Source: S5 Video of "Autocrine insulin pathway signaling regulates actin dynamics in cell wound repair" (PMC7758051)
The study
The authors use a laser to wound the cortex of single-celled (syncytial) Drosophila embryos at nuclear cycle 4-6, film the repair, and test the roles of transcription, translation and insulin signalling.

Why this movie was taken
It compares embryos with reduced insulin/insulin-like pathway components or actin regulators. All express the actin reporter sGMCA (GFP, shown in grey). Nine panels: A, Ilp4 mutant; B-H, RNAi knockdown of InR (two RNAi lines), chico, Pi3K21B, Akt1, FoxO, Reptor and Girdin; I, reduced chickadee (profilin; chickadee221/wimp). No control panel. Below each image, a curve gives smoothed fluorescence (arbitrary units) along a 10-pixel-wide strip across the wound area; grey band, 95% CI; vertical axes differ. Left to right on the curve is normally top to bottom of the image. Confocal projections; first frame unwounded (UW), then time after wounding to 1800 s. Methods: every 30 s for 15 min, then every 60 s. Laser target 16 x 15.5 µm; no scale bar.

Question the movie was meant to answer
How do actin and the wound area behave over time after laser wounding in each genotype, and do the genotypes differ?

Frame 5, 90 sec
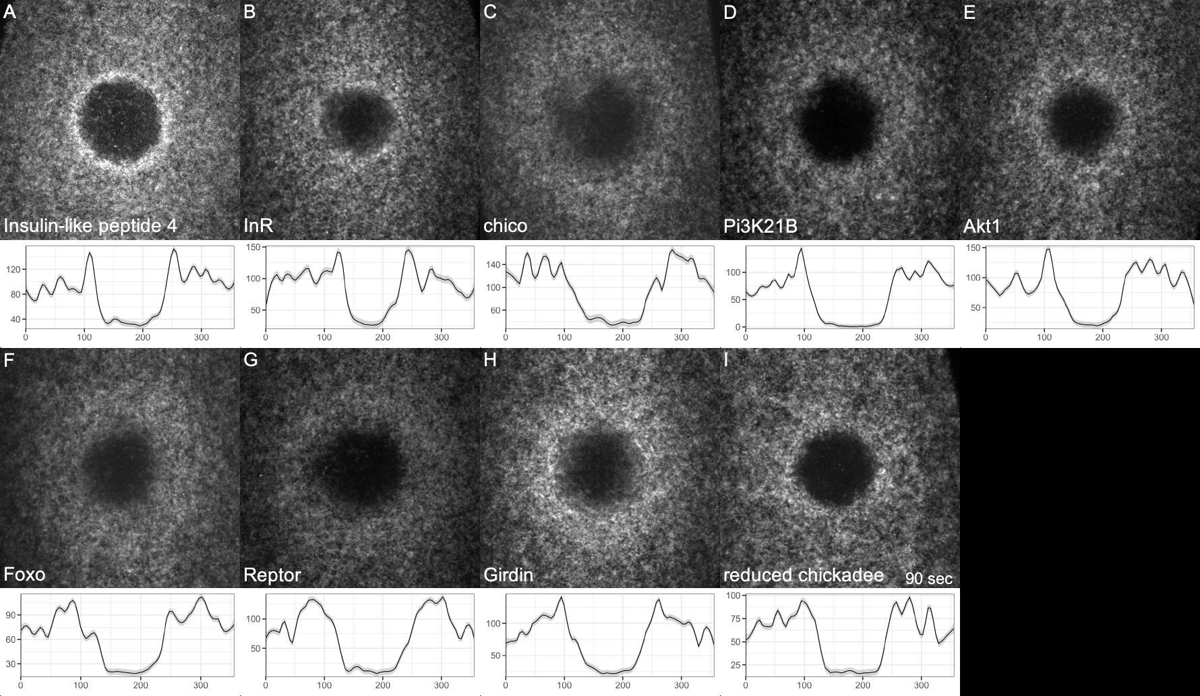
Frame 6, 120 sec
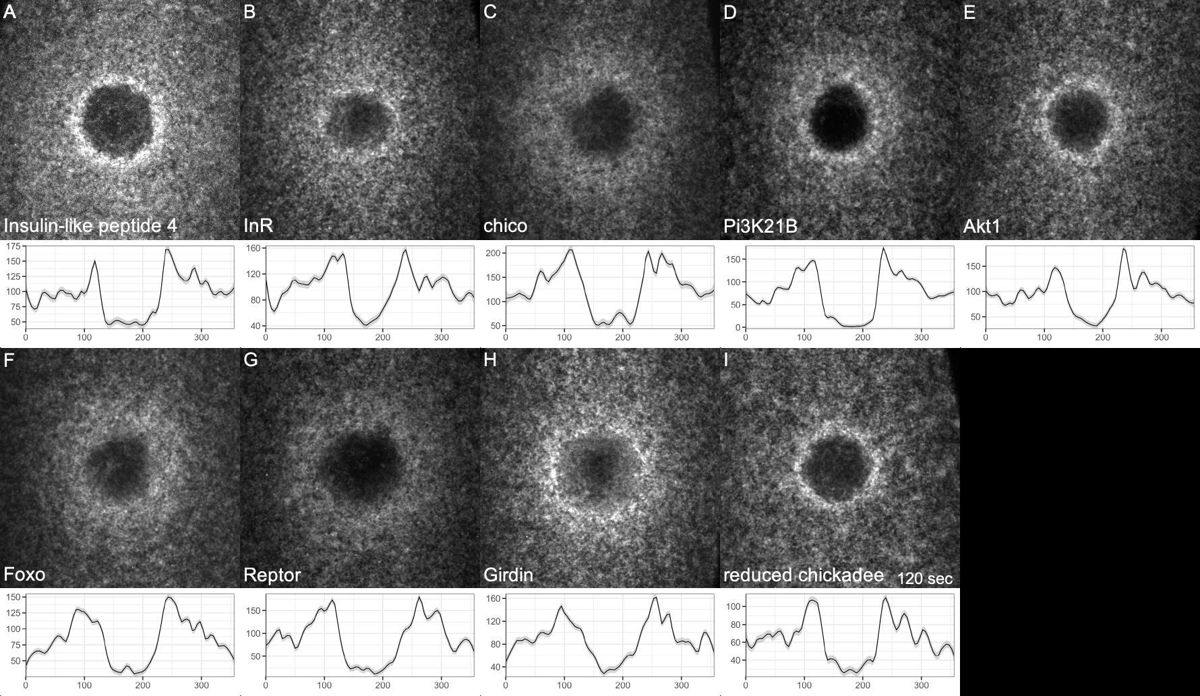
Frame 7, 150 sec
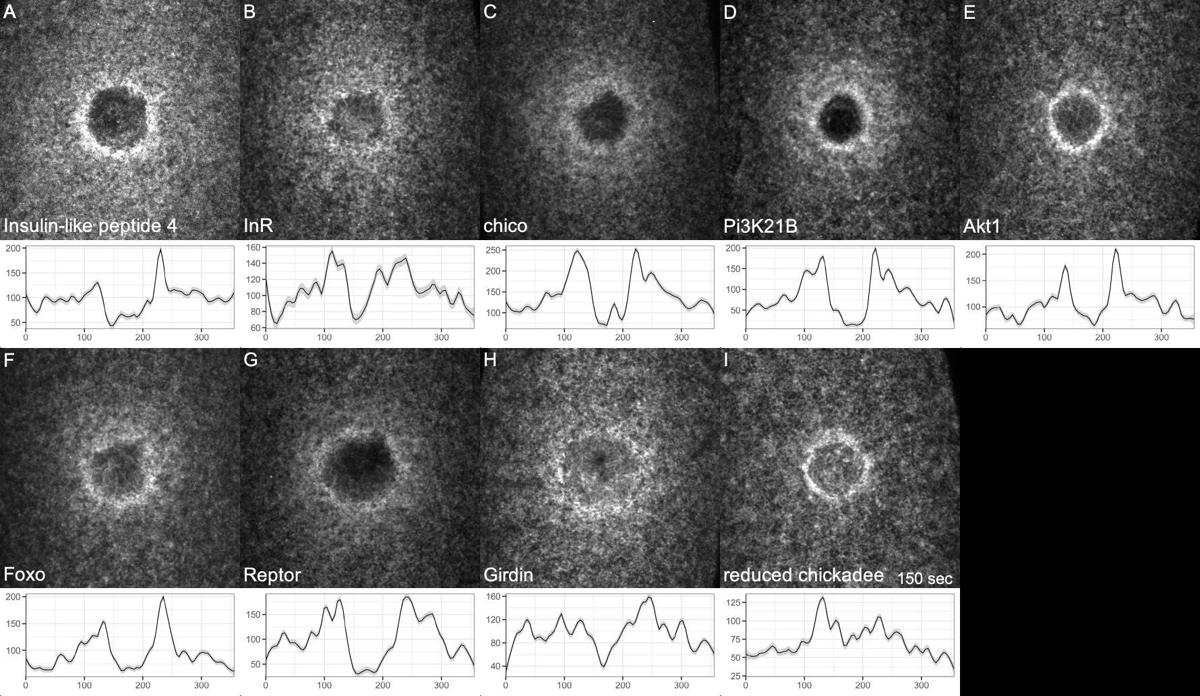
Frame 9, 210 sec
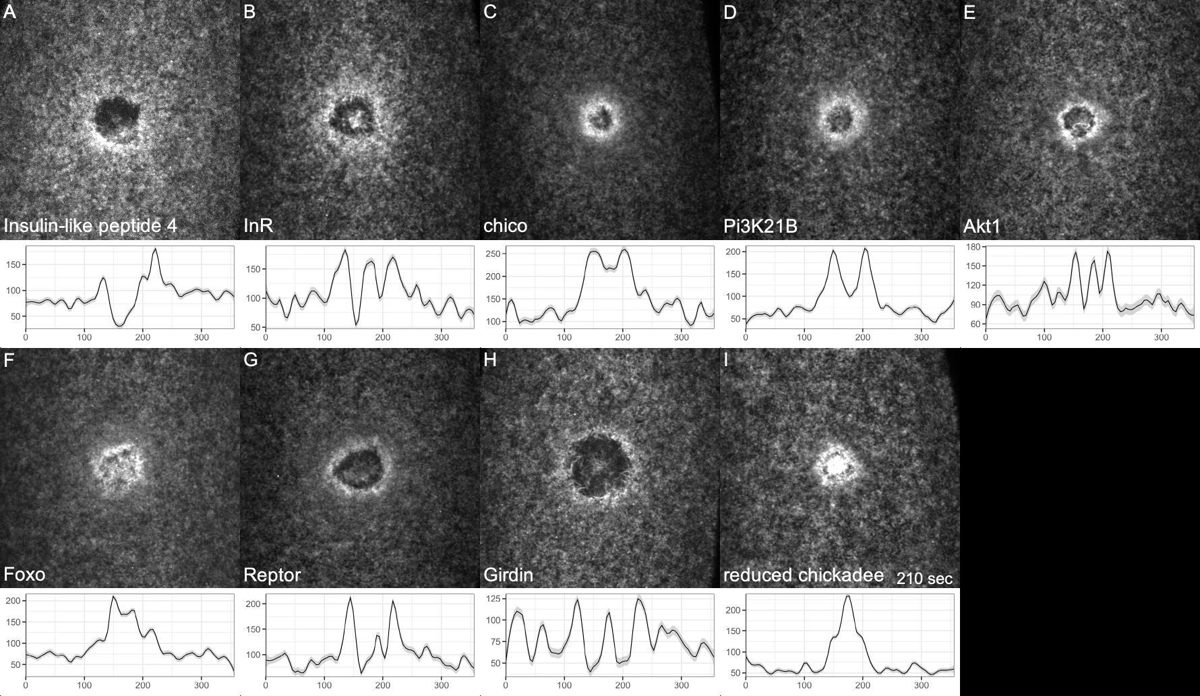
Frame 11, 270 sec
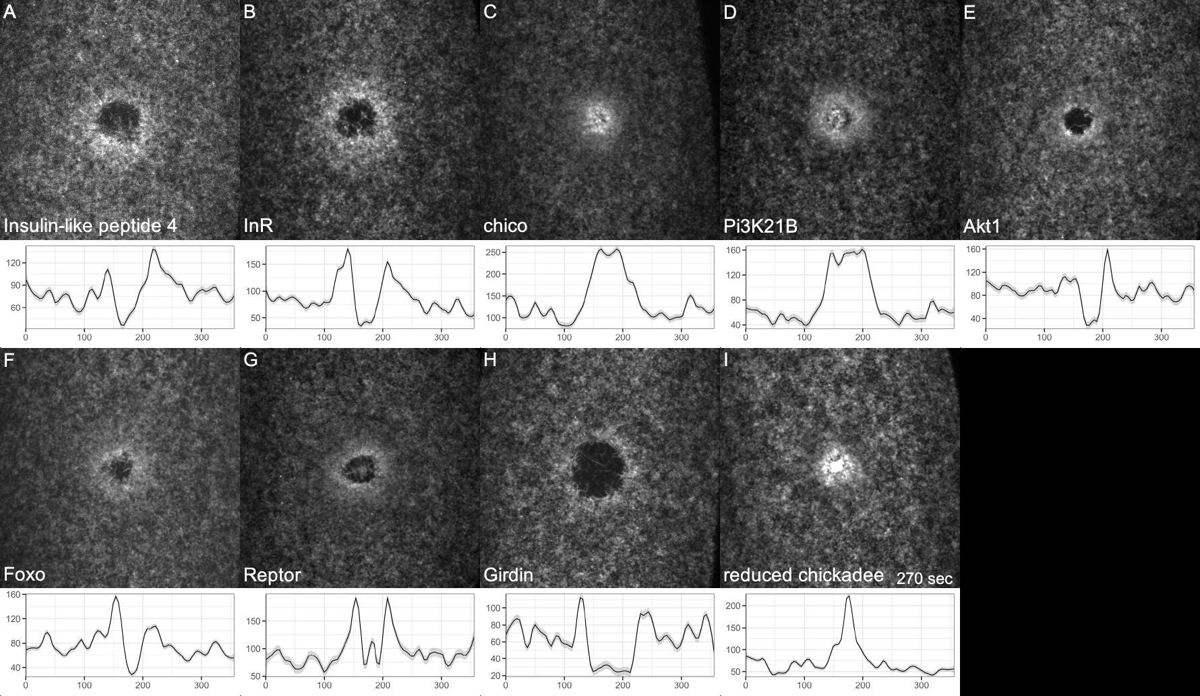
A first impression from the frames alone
Wound is bridged by actin mesh, then re-opens as a wide clean hole. At 120-180 s faint mesh fills most of the Girdin wound, leaving only a tiny dark core. At 210 s the mesh breaks up around a central swirl, and by 240-270 s the hole is wide, sharp and almost empty. No other panel reverses on this scale. Inference: the first mesh was not anchored to membrane or rim, and cortical tension or disassembly tore it out. Girdin, an actin-binding Akt target, could help anchor it. Alternatively, deeper actin left the projection, or the membrane plug failed a second time.

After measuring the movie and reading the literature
Wound fills with actin, then empties again
In one filmed fly embryo with reduced Girdin, a wound in the cell surface fills briefly with actin and then clears while its actin rim does not move outwards, which the paper already describes and which several other knockdowns also show.

Three tests could not be made from this movie: depth of the infill, state of the membrane, and a second Girdin embryo. A fourth, optical flow for tearing, failed its control. With imposed fading, an 8 px stretch was recovered as only 1.1-2.7 px, so the small flow measured in the real frames says little.

What is seen is clear. In the one Girdin embryo the wound fills with actin and then empties. Central signal relative to the surround rises from 0.31 at 60-90 s to 1.50 at 180 s and falls to 0.49 by 270 s. Surround texture and saturation do not suggest global defocus or a display effect.

The word 're-opens' does not fit. The bright rim moves from 53 px at 90 s to 37 px at 180-210 s, 34 px at 270 s and 28 px at 360 s. It pauses but does not widen. The later hole is the area inside a rim that had not closed. Mean wound area in the paper (n>=10) also shows no second rise.

Girdin is not alone. At a central radius of 12 px, 7 of 28 panels fill and then fall below the surround: Girdin, InR, Akt1, jbug, CG31075, dhd and GstD2. Two controls do not. The count shifts with radius: 9 at 8 px, 4 at 16 px, and only Girdin and dhd at 22 px. The first reader was therefore right that Girdin clears the widest area in this movie, but the sequence itself is shared.

Mechanism stays open. Rim signal falls together with the interior, which favours loss in place over transfer to the rim. Patchy break-up and remaining filaments suit tearing too. I hold disassembly at about 55%, tearing 20%, deep or diffuse infill 20%, and a second breach 5%. None ties the loss to Girdin's anchoring role.

The source paper reports the event. It says actin inside the wound is transient and disassembles before closure in insulin-pathway mutants, and calls Girdin similar. Fig 9E' marks both the infill and the open wound for this sequence, and kymographs in Figs 4, 6, 8, S2 and S3 show comparable cases. The nearest other paper, a review, presents Girdin as a crosslinker that strengthens the ring.

Verdict: a real event, not a re-widening, and already in print. A membrane marker with faster z-stacks in several embryos would decide the mechanism.

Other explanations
1. Mesh torn by tension for want of anchoring. For: patchy break-up and remaining filaments; small outward flow estimates (0.1 to 0.3 px per 30 s at r 10-30, 180-240 s). Against: no rim recoil or rim brightening; similar clearing in 6 of 27 panels that are not Girdin. The flow result is not evidence against it: in a synthetic control with fading to 0.6, an imposed 8 px stretch was recovered as only 1.1-2.7 px, and zero stretch gave 0.2-0.6. About 20%; not excluded.
2. Infill was deep or diffuse reporter that left the projection. For: haze at 90-150 s is smooth (texture 0.12-0.14). Against: 17-20 µm stacks at 0.25 µm steps, unchanged surround texture, filaments seen by 180 s. About 20%; not testable in a projection.
3. Second breach of the plug. For: nothing specific. Against: no second rim expansion. About 5%; no membrane or calcium signal to test it.
4. Global defocus, bleaching or display scaling as main cause: disfavoured by a check, as the loss is local to the wound.

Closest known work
PMC7758051 (opened, source): same embryo and event, in Fig 9E'. Left over: only the measured non-widening of the rim and the untested tearing idea.
PMC9497110 (opened in passages, review): Girdin as actin crosslinker supporting a robust ring; without Nullo the ring seems unanchored to membrane and is degraded quickly. Concerns the ring, not Girdin's interior mesh.
PMC12924074 (opened in passages): jeb and LpR2 knockdowns accumulate actin inside the wound; clearing not described in passages read.
PMC10036328 (opened in passages): SCAR knockdown, loose ring that disassembles early; ring rather than interior.

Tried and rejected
Rim re-expansion: none by ridge tracking. Transfer of torn mesh to rim: not seen. Optical flow as a test of tearing: withdrawn, because the synthetic control showed it misses stretch when signal fades. Girdin specificity: not supported at small central radius (7 of 28), but extent is unusual at r<22 (only Girdin and dhd). Defocus, saturation, bleaching: checked. Limits: wound centres are rough for fast-closing wounds; a fixed radius includes rim in small wounds, so counts fall as radius grows; ridge tracking fails for dhd at 210-270 s.

